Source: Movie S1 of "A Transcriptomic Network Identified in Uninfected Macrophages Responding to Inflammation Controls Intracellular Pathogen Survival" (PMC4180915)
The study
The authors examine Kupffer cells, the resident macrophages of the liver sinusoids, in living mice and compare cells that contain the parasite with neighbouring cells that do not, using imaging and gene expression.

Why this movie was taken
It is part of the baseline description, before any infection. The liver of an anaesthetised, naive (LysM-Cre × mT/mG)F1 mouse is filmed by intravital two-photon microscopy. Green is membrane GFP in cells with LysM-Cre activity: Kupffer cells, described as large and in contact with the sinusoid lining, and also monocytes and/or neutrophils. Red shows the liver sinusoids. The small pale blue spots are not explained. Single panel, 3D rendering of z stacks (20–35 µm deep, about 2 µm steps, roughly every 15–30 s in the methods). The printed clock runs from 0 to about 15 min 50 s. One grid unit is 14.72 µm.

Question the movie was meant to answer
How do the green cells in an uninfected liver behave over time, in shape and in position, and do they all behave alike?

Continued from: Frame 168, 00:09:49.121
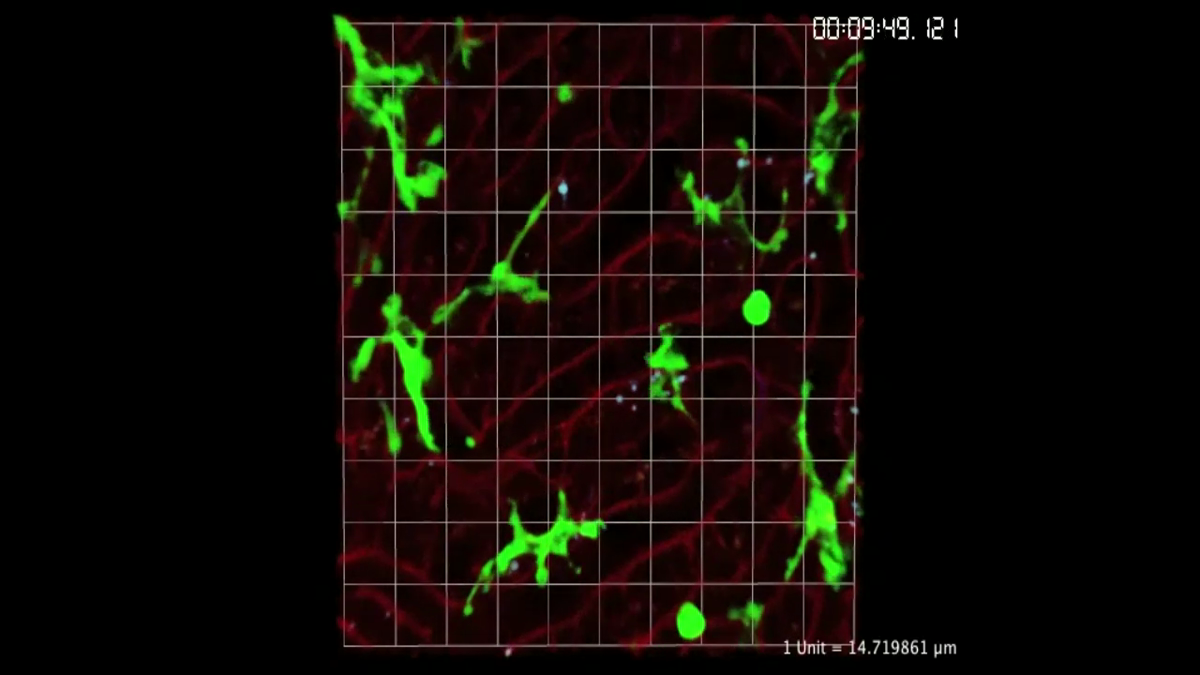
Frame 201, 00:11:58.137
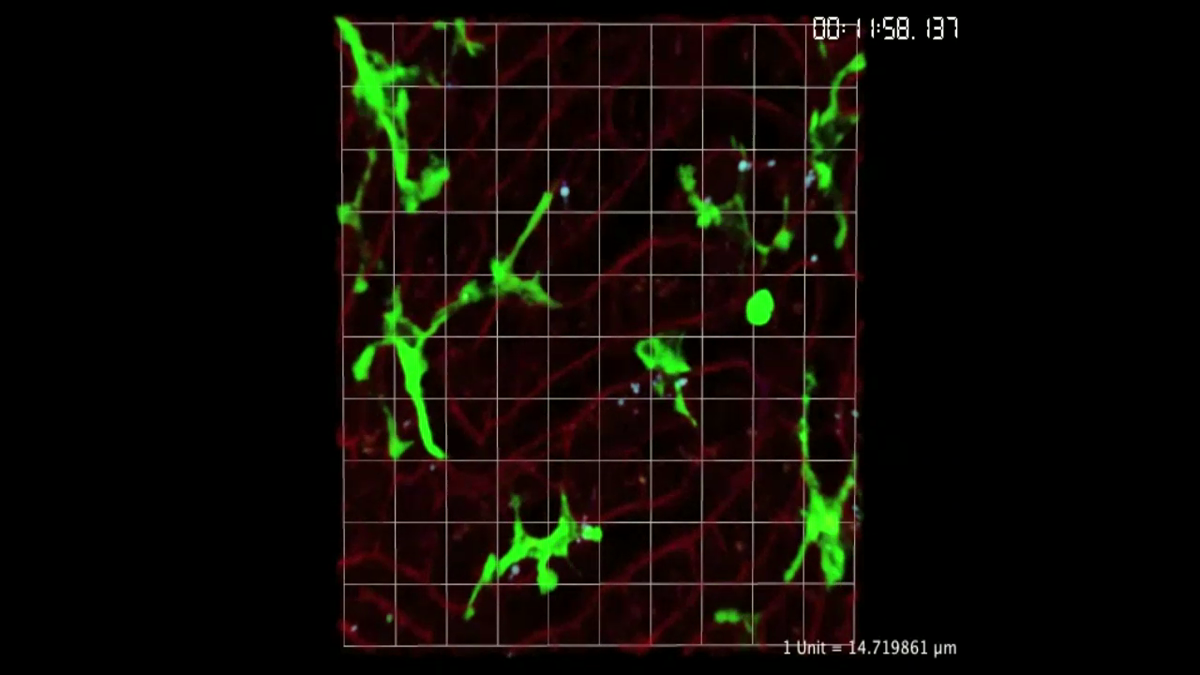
The visiting leukocytes diverge further: one stays firmly arrested while others leave. The round cell that re-adhered around 8:19 has now held for over three and a half minutes with only slight changes in outline, so sinusoidal adhesion here can last from seconds to minutes. The lower-edge cell pauses, then advances about 6 µm by 10:27 as the lower branched cell's ragged process reaches toward it. The two touch at 10:41, within a few micrometres of the site an earlier round cell had held for over six minutes, and the compact cell is gone by 10:53, by release into blood or movement out of depth. The topmost cell fades completely without moving, so a gradual slip out of the imaged depth, by the cell or by drifting tissue, is likelier than release.

The branched cells, probably Kupffer cells, still keep their stations. The Y-shaped cell's arm meets the long left cell again by 10:53 and stays joined, so their earlier break looks like withdrawal of a renewable contact. The central cell broadens its upper lobe, extends it sideways by 11:06, and curls it into a hollow loop by 11:32 that persists, probably a ruffle or cup with no visible cargo. The upper-right cell draws its smooth hook into a knob.

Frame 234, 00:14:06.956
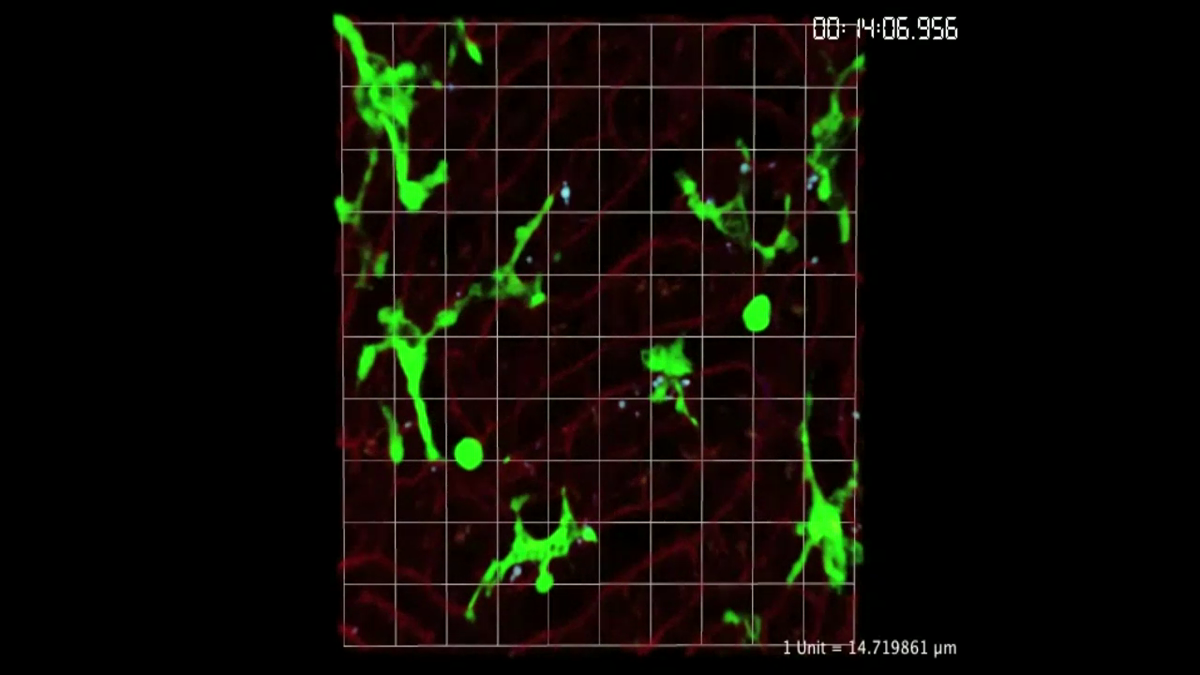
The sinusoids keep catching leukocytes for very short stops while one stays firmly arrested. A round cell, absent at 11:58, lodges against the lower branched cell's process at 12:11 and is gone by 12:36. Another, or the same cell returning, sits at almost the same site at 13:41, is ragged at 13:54 and has left by 14:07. Both stops fall within about 3 µm of the place held by the round cell of the first six minutes, so this spot catches leukocytes repeatedly, perhaps through its vessel shape or contact with the macrophage. A bulb also sits on the right-hand branched cell's lower end at 13:28 only, probably another brief docking. At 13:54 a dim, hollow body lies by the left-edge processes, and at 14:07 a bright round cell holds near the long left cell's tip. The arrested cell has now held for almost six minutes with only slight drift, so adhesion strength clearly differs among visitors.

The branched cells, probably Kupffer cells, stay in place while rebuilding their membranes. The central cell raises an upper protrusion from 12:11, closes its loop by 12:49, then spreads a fringed fan; the loop was therefore probably a ruffle. The uppermost left cell opens into hollow folds by 13:15, and the cell above the arrested leukocyte spreads a thin, looped sheet, both consistent with surface sampling. The strand joining the Y-shaped and long cells thins and becomes beaded, but persists.

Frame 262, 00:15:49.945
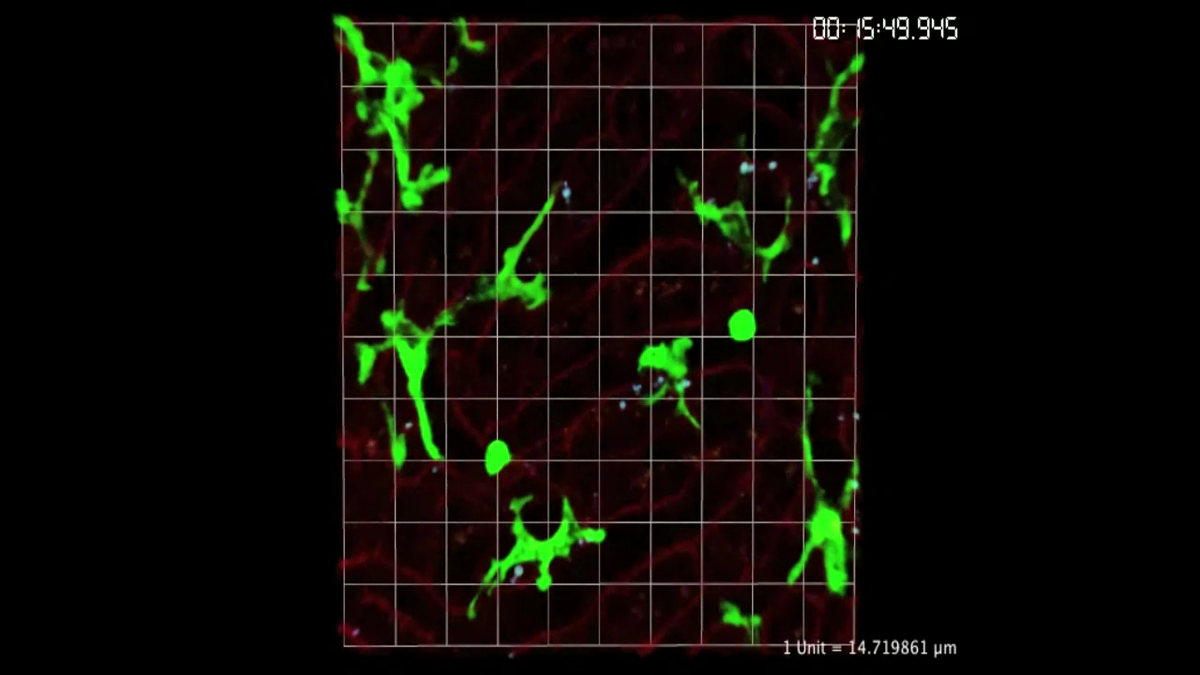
The visiting leukocytes now show the slow end of their range. The round cell near the long left cell's tip neither releases nor jumps. It creeps away from that tip, covers about 8 µm in all, and moves faster and becomes more angular after 15:24, as expected of adhesion passing into amoeboid crawling. The long-arrested cell shifts about 5 µm, mostly before 14:58, then holds again, so its anchorage slips without failing.

The branched cells, probably Kupffer cells, stay put to the end. The central cell pushes a thin loop sideways by 15:11, thickens its rim by 15:24, then closes it into a solid lobe while its lower processes stay anchored. This fits another ruffle or macropinocytic cup, with no cargo visible. The strand between the Y-shaped and long cells dims until continuity is uncertain.

Across these 16 minutes, the uninfected liver combines fixed macrophages with restless surfaces and leukocytes that tether, crawl, arrest or leave.

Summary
Uninfected sinusoids hold two working populations of myeloid cells. Large branched cells, probably Kupffer cells, stay anchored along the vessels from 0:00 to 15:50; the roughly 10 µm they shift on screen is shared with the sinusoids and so is tissue drift. Their surfaces keep changing. The central cell spreads a fan by 2:56, forms cups and arcs around 4–6 min, holds a curled loop from 11:32 until it closes by 12:49, and ends as a solid lobe, while its lower processes hold within about 2 µm. This probably reflects actin-driven sampling of blood, as motile protrusions on static Kupffer cell bodies have been seen in other healthy mice (PMC9525399), although no uptake is visible.

Compact round cells, probably neutrophils or monocytes, use the same vessels as a route. One crawls about 27 µm outward by 2:56, turns, and retraces the same path at about 9 µm/min to near its start by 6:10, like the hairpin paths and pace of patrolling monocytes in other vessels (PMC5742122). Others lodge for under a minute (1:39, 12:11), disappear abruptly after minutes (5:31), or settle for the rest of the movie with one slow slip (from 8:19). Several touch branched cells and leave (3:35, 7:01, 10:41), and one spot beside the lower branched cell holds round cells repeatedly (0:00–6:35, 10:41, 12:11, 13:41). Release into flow is likely for abrupt losses, but movement out of depth cannot be excluded. No lasting cluster forms, so the visits look like routine traffic.

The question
The GFP-positive cells do not behave alike. Branched cells keep their positions and change shape locally; compact cells move, arrest or vanish. The frames at 0:00, 2:56, 6:10, 9:49 and 15:50 show this clearly: the same branched cells recur in the same places relative to the sinusoids, while the round cells differ in number and site. Branched cells also differ among themselves: over about a minute, the central, upper-right and Y-shaped cells replace nearly half of their outline, the long left, bottom-left and right-hand cells about a quarter, though thinner, dimmer cells exaggerate this contrast. The movie answers the question clearly for shape and position, but only partly for identity, because LysM-Cre labels all these lineages. Fast moves between frames and depth changes also make some tracks uncertain.

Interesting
1. Two branched neighbours on the left start apart, meet by 3:47, separate by 5:57, touch again at 6:48–7:14, are apart again around 9:30, rejoin by 10:53, and are uncertain at the end. Resident macrophages may make renewable contacts, or one thin process may dim. Repetition raises confidence that the gap really opens and closes, but confidence that two cells are involved is moderate to low. Mosaic two-marker labelling of Kupffer cells with faster, finer z sampling would decide.

2. The central cell confines its large remodelling to one end, suggesting a separate anchoring side and a flow-facing sampling side. Confidence is good for the asymmetry, low for its cause. Imaging with a plasma tracer and fluorescent particles would show whether ruffles face the lumen and take up cargo; actin or adhesion inhibitors could test the mechanism.

3. Pale spots keep their arrangement beside the central cell and elsewhere throughout, and a bright one stays within about 0.5 µm relative to the sinusoids, so they are fixed in tissue rather than carried in blood. They could be retinoid droplets of stellate cells or autofluorescent deposits. Confidence is high for stability, low for identity. Emission spectra and desmin or lipid staining would test this.

